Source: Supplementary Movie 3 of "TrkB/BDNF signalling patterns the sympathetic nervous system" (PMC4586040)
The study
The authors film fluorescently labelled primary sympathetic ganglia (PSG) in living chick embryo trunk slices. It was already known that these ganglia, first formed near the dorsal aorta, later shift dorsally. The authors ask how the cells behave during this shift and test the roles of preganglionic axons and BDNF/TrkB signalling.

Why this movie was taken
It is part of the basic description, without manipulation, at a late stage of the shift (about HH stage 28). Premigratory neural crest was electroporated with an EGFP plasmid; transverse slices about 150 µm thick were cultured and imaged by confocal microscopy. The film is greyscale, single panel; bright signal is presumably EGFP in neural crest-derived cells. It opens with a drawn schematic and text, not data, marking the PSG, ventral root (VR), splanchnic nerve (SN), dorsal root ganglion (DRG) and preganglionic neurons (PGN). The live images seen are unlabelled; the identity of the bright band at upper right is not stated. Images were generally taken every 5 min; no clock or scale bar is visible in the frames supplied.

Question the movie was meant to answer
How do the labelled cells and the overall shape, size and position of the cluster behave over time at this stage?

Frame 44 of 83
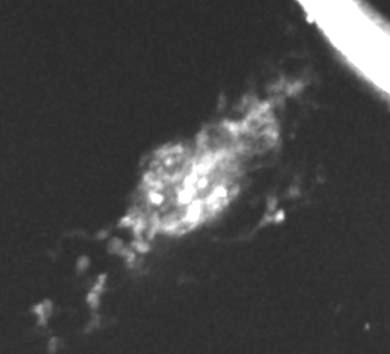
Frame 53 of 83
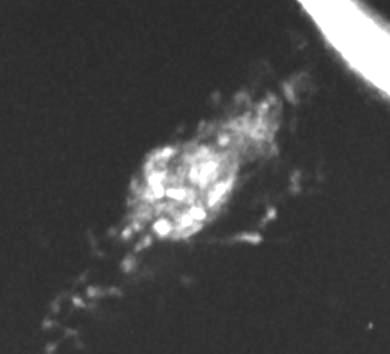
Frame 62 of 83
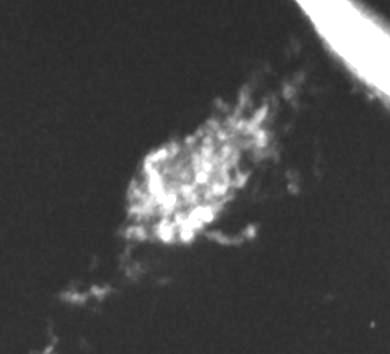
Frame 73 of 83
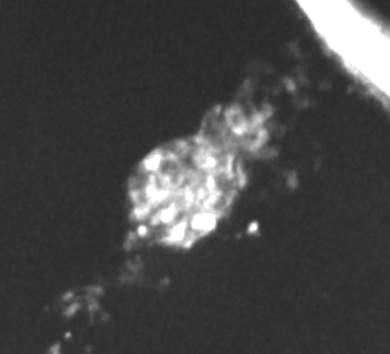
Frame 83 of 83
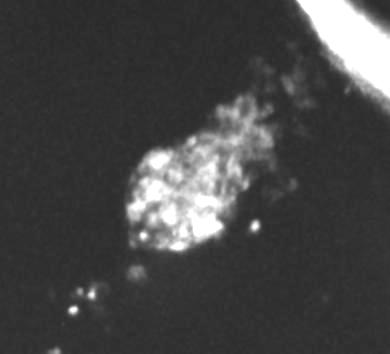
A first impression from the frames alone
The incoming front and rear part: the front merges with the ganglion while the rear stays outside as a sphere. Seen: a bent continuous process (50) resolves into two bodies (52-53), rejoins (54-62), then parts again. The front shortens into the ganglion margin (64-71). The rear stays almost still, its connecting fibre turns faint and beaded (about 68-75), and it ends as a smooth sphere (78-83). Inference: either two cells travelled in tandem and only the first was accepted, or one cell tore and left part of its body behind. Both differ from the simple captioned story of one cell moving in.

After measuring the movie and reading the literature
Two cells approach the ganglion; one stays out
In a film captioned as one cell rejoining a nerve ganglion, there appear to be two neighbouring labelled bodies: the first merges with the ganglion's edge in the image, while the second follows, stalls just outside, loses its processes and ends as a still, smooth ball whose state was not tested.

No depth stack, nuclear label or death reporter exists for this event, so what follows is one pair in one film, with cell number, entry and death inferred.

Supplementary Movie 3 asks the viewer to watch a cell move into a recondensing sympathetic ganglion. The first reader noticed that a front part goes in while a rear part stays out as a sphere. The pixels confirm it. Frames 26-83 have no repeats and the nerve edge is stable to within half a pixel until at least 71.

The history before frame 50 helps choose between two cells and one torn cell. At 26 there are already two separate bodies of similar signal, 24k and 23k, divided by a dark gap in several frames. Part of the upper one stays behind. The remaining pair meets at 41-50, looks like one bent process, and at 51-53 resolves into a front of 22-27k and a rear of 15-17k with a roughly conserved total. Two touching cells fit best. Overlap prevents saying which body leads, and tearing or division is unlikely but not excluded.

One correction: the rear first follows, about 24 px along the front's path at 51-60, then stays within about 10 px from 63. As the front shortens into the margin, the bridge fades from 52-77 to 6-12 grey levels and beads appear. The rear becomes round and compact while keeping its signal.

Two measurements count against a special fate. Rounding occurred earlier in this same group, at 26-32 and 41-45, and was reversed, so it is not proof of death. And bright near-round bodies outside the ganglion rise from 0 at 58-63 to 4 at 83, of which 2 are other compact bodies in the tail. That favours a shared late cause, such as isolation, slice ageing or light, over anything specific to losing a partner. None of the five other movies sampled repeats the pair sequence; Movie 2 wanderers return.

The source paper pictures the two bodies: Fig. 1x,y show the second outside and Fig. 1u the final dot. Its text describes an individual cell returning, and the Discussion and Methods, Figs 2 and 5 and the supplement add nothing on it. Contact-dependent following is known in zebrafish trunk crest. What is left is a caveat to the caption: two bodies set out, one merged, one stayed outside, for reasons untested.

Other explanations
1. One cell tore (about 7%). For: one continuous bent process at 50. Against: two bodies at 26-38; rear of 15-17k. 
2. A division at 41-50 (about 6%). For: bright round body at 41-45, then two bodies. Against: two before and two after, unequal signals; no nuclear marker to exclude it. 
3. Unrelated cells overlapping in the image, or the front lying above or below the ganglion (about 7% for the former; the latter cannot be quantified without z). Against: the rear retraces the front's path and a fine bridge outlasts separation. 
4. Drift or focus artefact for the sphere (under 5%). Against: stable frame to 71 and stable integrated signal. Display clipping exaggerates brightness. 
5. Cause of the sphere: general slice ageing or light damage, favoured by 2 compact tail bodies (plus 1 borderline) at frame 83, versus partner loss, supported only by timing in 1 event. Tail cells are isolated too, so isolation in general is not excluded. 
6. Reversible quiescence or pre-mitotic rounding (about 30-40% against death).

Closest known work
Nearest mechanism: PMC4893160 (opened at keyword passages). Same: in zebrafish trunk neural crest chains, followers need cell contact to migrate. Differs: other species, early ventral migration, ablation; no straggler rounding in the passages read. 
Nearest case: PMC4586040, the source (opened): same event pictured, second body undescribed. 
PMC3367809 (opened at passages): modelled chains break when cells lose contact; simulation only. 
PMC1805739 (opened at passages): TrkB-positive chick sympathoblasts and trophic dependence; no live stragglers. 
PMC4448751 (opened at passages): enteric cell adhesion; no match. 
Other search hits were seen as openings only. Left as new: only a description of one left-out body's stall and rounding during final recondensation.

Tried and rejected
Tracing which body became the front: partition at 41-50 is unstable and both assignments fit (upper arm plus leading process 21.8k, or lower body 27-30k). First round-body count: only 1-2 per frame and it missed tail spheres seen by eye; redone with a watershed, which over-segments (23-47 peaks), so only its bright compact class is used and not a fraction of cells. Lower-right speck as drift reference: it moves over 20 px and disappears. Rear measurements at 61-62 are contaminated by merging. Movie 2 as nuclear control shows no equivalent pair. A claim that separation caused the rounding was dropped after; the claim of culling was narrowed.

